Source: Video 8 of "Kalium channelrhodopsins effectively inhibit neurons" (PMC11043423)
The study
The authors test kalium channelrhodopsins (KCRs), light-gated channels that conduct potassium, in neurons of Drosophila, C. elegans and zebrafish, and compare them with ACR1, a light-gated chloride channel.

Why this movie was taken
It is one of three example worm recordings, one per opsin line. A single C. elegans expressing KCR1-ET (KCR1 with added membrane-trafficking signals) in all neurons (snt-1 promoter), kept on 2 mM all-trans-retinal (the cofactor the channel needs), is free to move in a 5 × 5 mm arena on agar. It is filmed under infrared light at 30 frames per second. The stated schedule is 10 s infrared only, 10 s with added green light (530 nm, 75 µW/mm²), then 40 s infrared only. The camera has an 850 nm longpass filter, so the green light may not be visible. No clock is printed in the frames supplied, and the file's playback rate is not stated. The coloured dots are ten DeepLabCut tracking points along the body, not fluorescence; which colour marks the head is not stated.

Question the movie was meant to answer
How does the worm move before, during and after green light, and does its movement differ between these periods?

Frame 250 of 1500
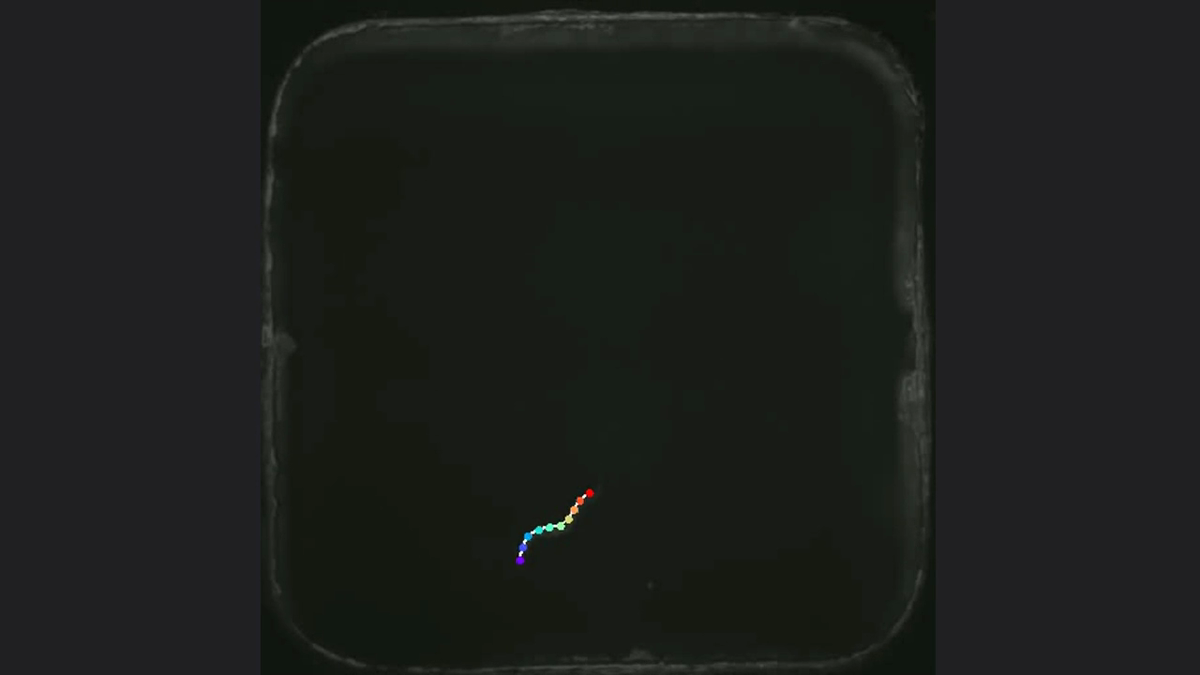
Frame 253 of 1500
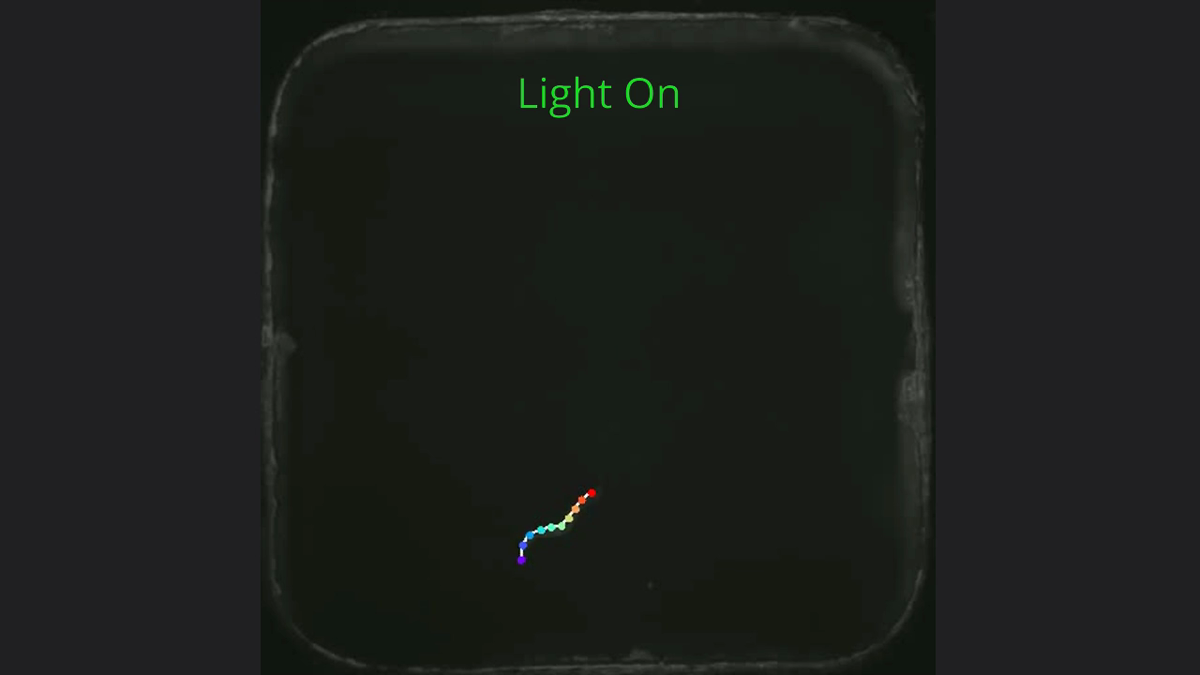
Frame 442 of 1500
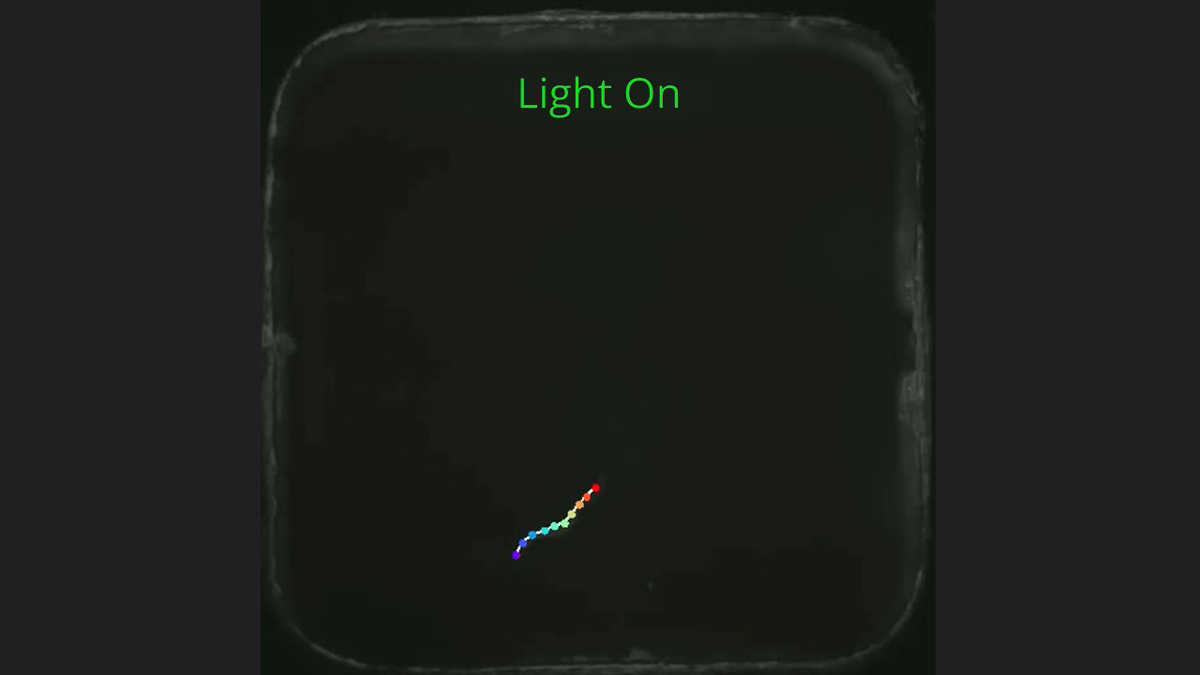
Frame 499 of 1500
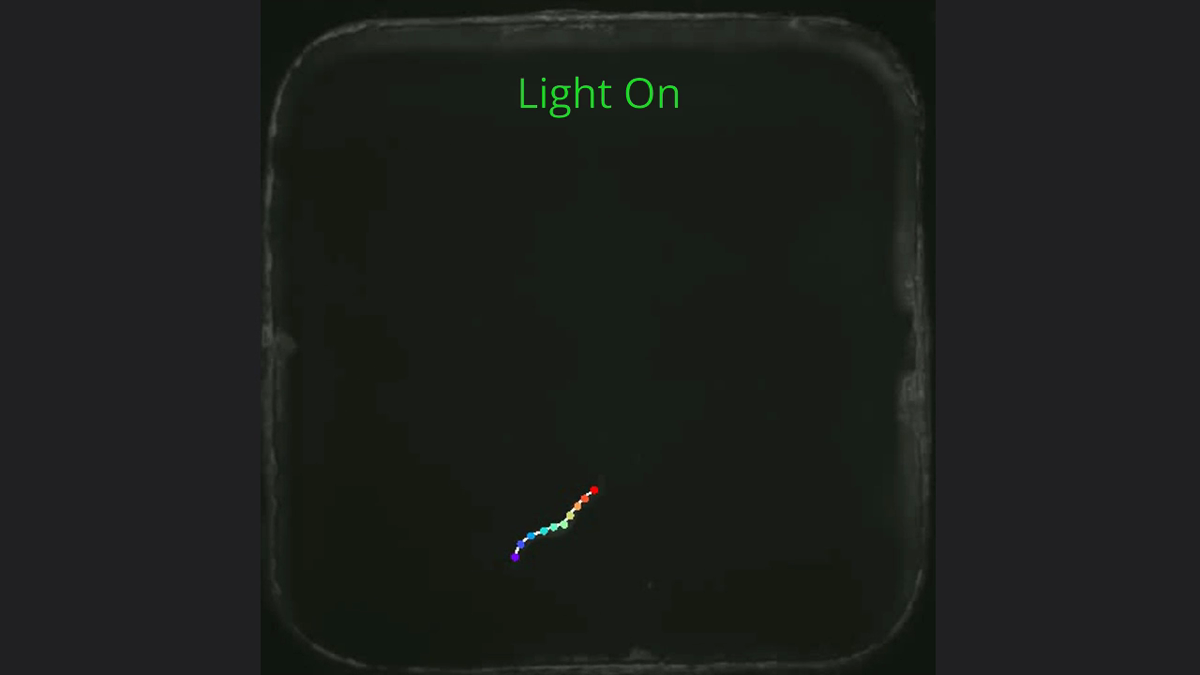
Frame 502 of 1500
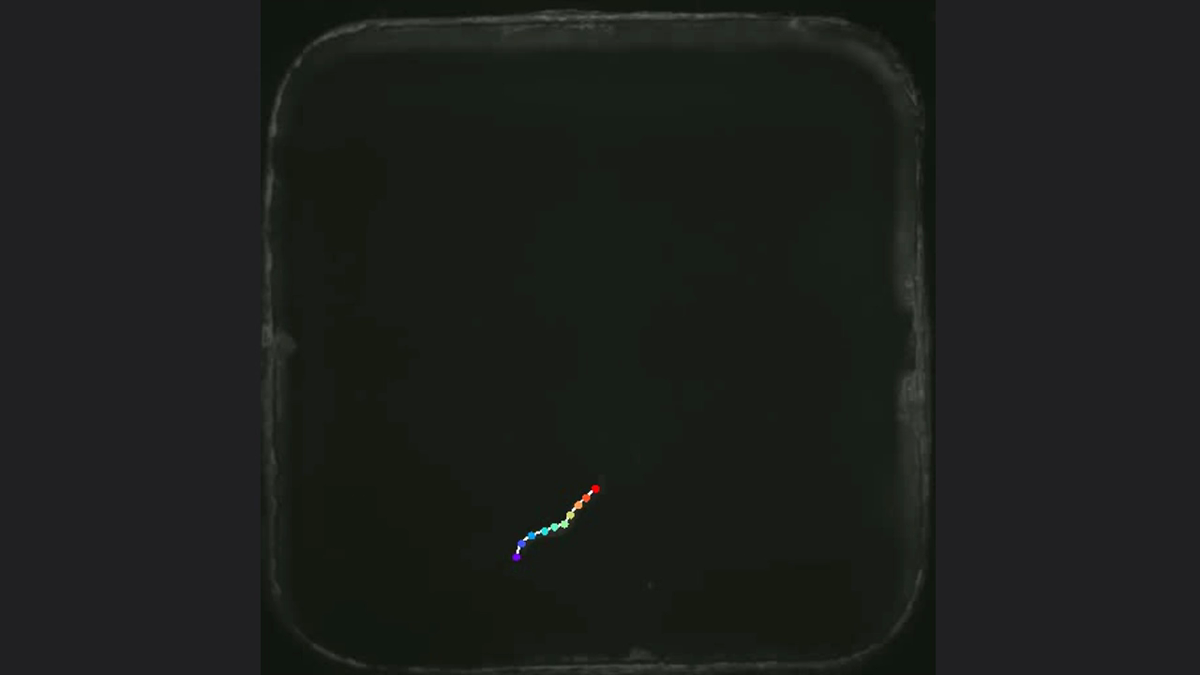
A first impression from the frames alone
Light seems to freeze an ongoing pause with head sweeps, and the worm then resumes the same state in almost the same place. Frames: before light (172-250) the body is nearly stationary while the head tip sweeps. During light the head sweeps are lost too. After light-off (599-770) sweeps return while the body still does not travel, and posture at 685-770 nearly matches that at 214-250. The summary suggests that head circuits may recover before ventral-cord drive. A different reading is that the behavioural state before light (sweeps without travel) outlasts about 10 s of reduced neuronal output. Established knowledge: slow neuromodulators and neuropeptides maintain roaming, dwelling and quiescent states over much longer times than fast synaptic activity. Inference: such slow signals, or held body posture, could carry the state across the silence, making the order of recovery a continuation and not a property of KCR1-ET release.

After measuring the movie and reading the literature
Worm paused before light, paused again afterwards
One worm that had stopped crawling about four seconds before light silenced its neurons stayed almost still in the light, then swept its head on a nearly still body for some six to nine seconds before crawling, but this single example cannot show that it returned to its earlier state.

The tests that would decide this finding could not be run: many worms sorted by behaviour before light, mock-light trials, and neuropeptide-release mutants. What can be checked is whether the described sequence is real, and whether it occurs in the paper's other two worm movies.

It is real in this worm. It crawled forward until about 5 s and had stopped by about 6 s, some 4 s before light. The body then stayed nearly still while the head bent weakly, over 15-26 degrees. In light, after the first 2 s, head bends shrank to 5-13 degrees. Large sweeps returned about 4 s after light-off; the mid-body left its held position only at 8-9 s. By frames 685-770 the body lay within 6-19 µm of its position before light.

Several measurements limit what this means. At light-on the whole body slid about 58 µm tailward without a change in length, and crept back later, so light did not simply freeze the worm. Whether this was a brief reversal or a passive recoil is untested. After light-off the worm was quiet for about 2 s before sweeping, and the sweeps were larger than before light. Small bends near the tail began almost as early as those of the head. The main body bend never left during light, so a matching posture afterwards needs no memory.

The full pattern appears in 1 of 3 worms. The ACR1 worm moved its head tip first but its state before light was mixed and its posture did not return. The KCR1-GS worm was also mixed before light, then restarted with its whole body moving tail-first, and later lay still for about 30 s. Head-first movement thus holds in 2 of 3 worms, and two worms with mixed prior states restarted differently. With one worm per opsin, prior state and opsin cannot be separated. Pausing with sweeps also fills 17-53% of this worm's dark windows, so a chance match is plausible.

The paper plots mean centroid speed and reports rapid recovery; it does not examine the head separately. The nearest paper, on pan-neuronal Arch, already shows delayed recovery after long light and movement without travel. Head oscillation with a stalled body is also known.

I therefore favour ordinary recovery in a worm that happened to be pausing (about 50%). The first reader's point stands as a caution: this worm had stopped before light, so it demonstrates neither a light-induced stop of crawling nor a recovery order specific to KCR1-ET. It does not establish that a behavioural state outlasts silencing.

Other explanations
(a) State outlasts silencing through slow signals: about 10%. For: this worm was still-with-sweeps before and after. Against: clear match in 1 of 3 worms only; the ACR1 and KCR1-GS worms both had mixed states before light yet restarted very differently; about 2 s of quiet and different sweep size here; the pause was only about 4 s old; no neuromodulator was measured. (b) Two short pauses that match by coincidence: about 25%. For: the state is common in this worm's dark periods, 17-53% of windows. Against: recovery from light would itself favour a still body, so the second pause is probably not independent of light. (c) Slowly clearing inhibition, with weak sweeps as partial paralysis: about 12%, overlaps with the main explanation. For: sweep range grows 14, 33, 29, 37, 46, 96 deg (not strictly monotonic). Against: the ACR1 worm is as slow to crawl, although ACR1 is a different channel. (d) Tracking artefact: under 3% for the main sequence; fixed landmarks and brightened raw pixels agree. Tracker head-tail swaps occur only late, about 48-57 s.

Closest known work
Nearest: PMC3357435 (opened, passages): pan-neuronal Arch worms stop in green light; after 30 s of light recovery is delayed in most worms, up to 15 s, and some move without forward or backward travel while still lit. Same: whole nervous system silenced, delayed recovery, movement without travel. Left as new: only the time-resolved head and body record in one KCR1-ET worm whose pause began before light.
Also opened (passages): PMC5780044, head oscillation with a stalled body after ablation, not recovery from silencing. PMC7014571, head-casts as a separate faster action that increases as crawling slows; no global silencing. PMC6736843, RIS activation freezes posture and head for 10 s and worms then often reverse; different means. PMC6536681, pan-neuronal ACR worms recover within about 1 s with about 5% elongation in light; recovery is slower here and no onset elongation was measured. PMC12866730, KCR variants can turn from inhibiting to activating in prolonged light; a possible but untested lead for the KCR1-GS worm. PMC9763335, optoSynC recovery over minutes.
Not opened, abstracts only: PMC8660023 (roaming and dwelling), PMC8139836 (sustained motor state). My searches found no paper sorting worms by behaviour before pan-neuronal silencing; this is a limited search.

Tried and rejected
Elongation as the cause of the light-on slide: length unchanged. Arena or camera movement: landmarks fixed. Posture match as evidence of memory: the body bend never left during light, so no neural memory is needed. Slide as a general opsin effect: 1 of 3 worms; no onset shift in Video 7, and in Video 9 the movement began before light. Head-first as a rule: fails in 1 of 3. Prior state as a predictor: my first draft called the ACR1 worm paused before light; the 1-s windows do not support that, so I withdraw it.

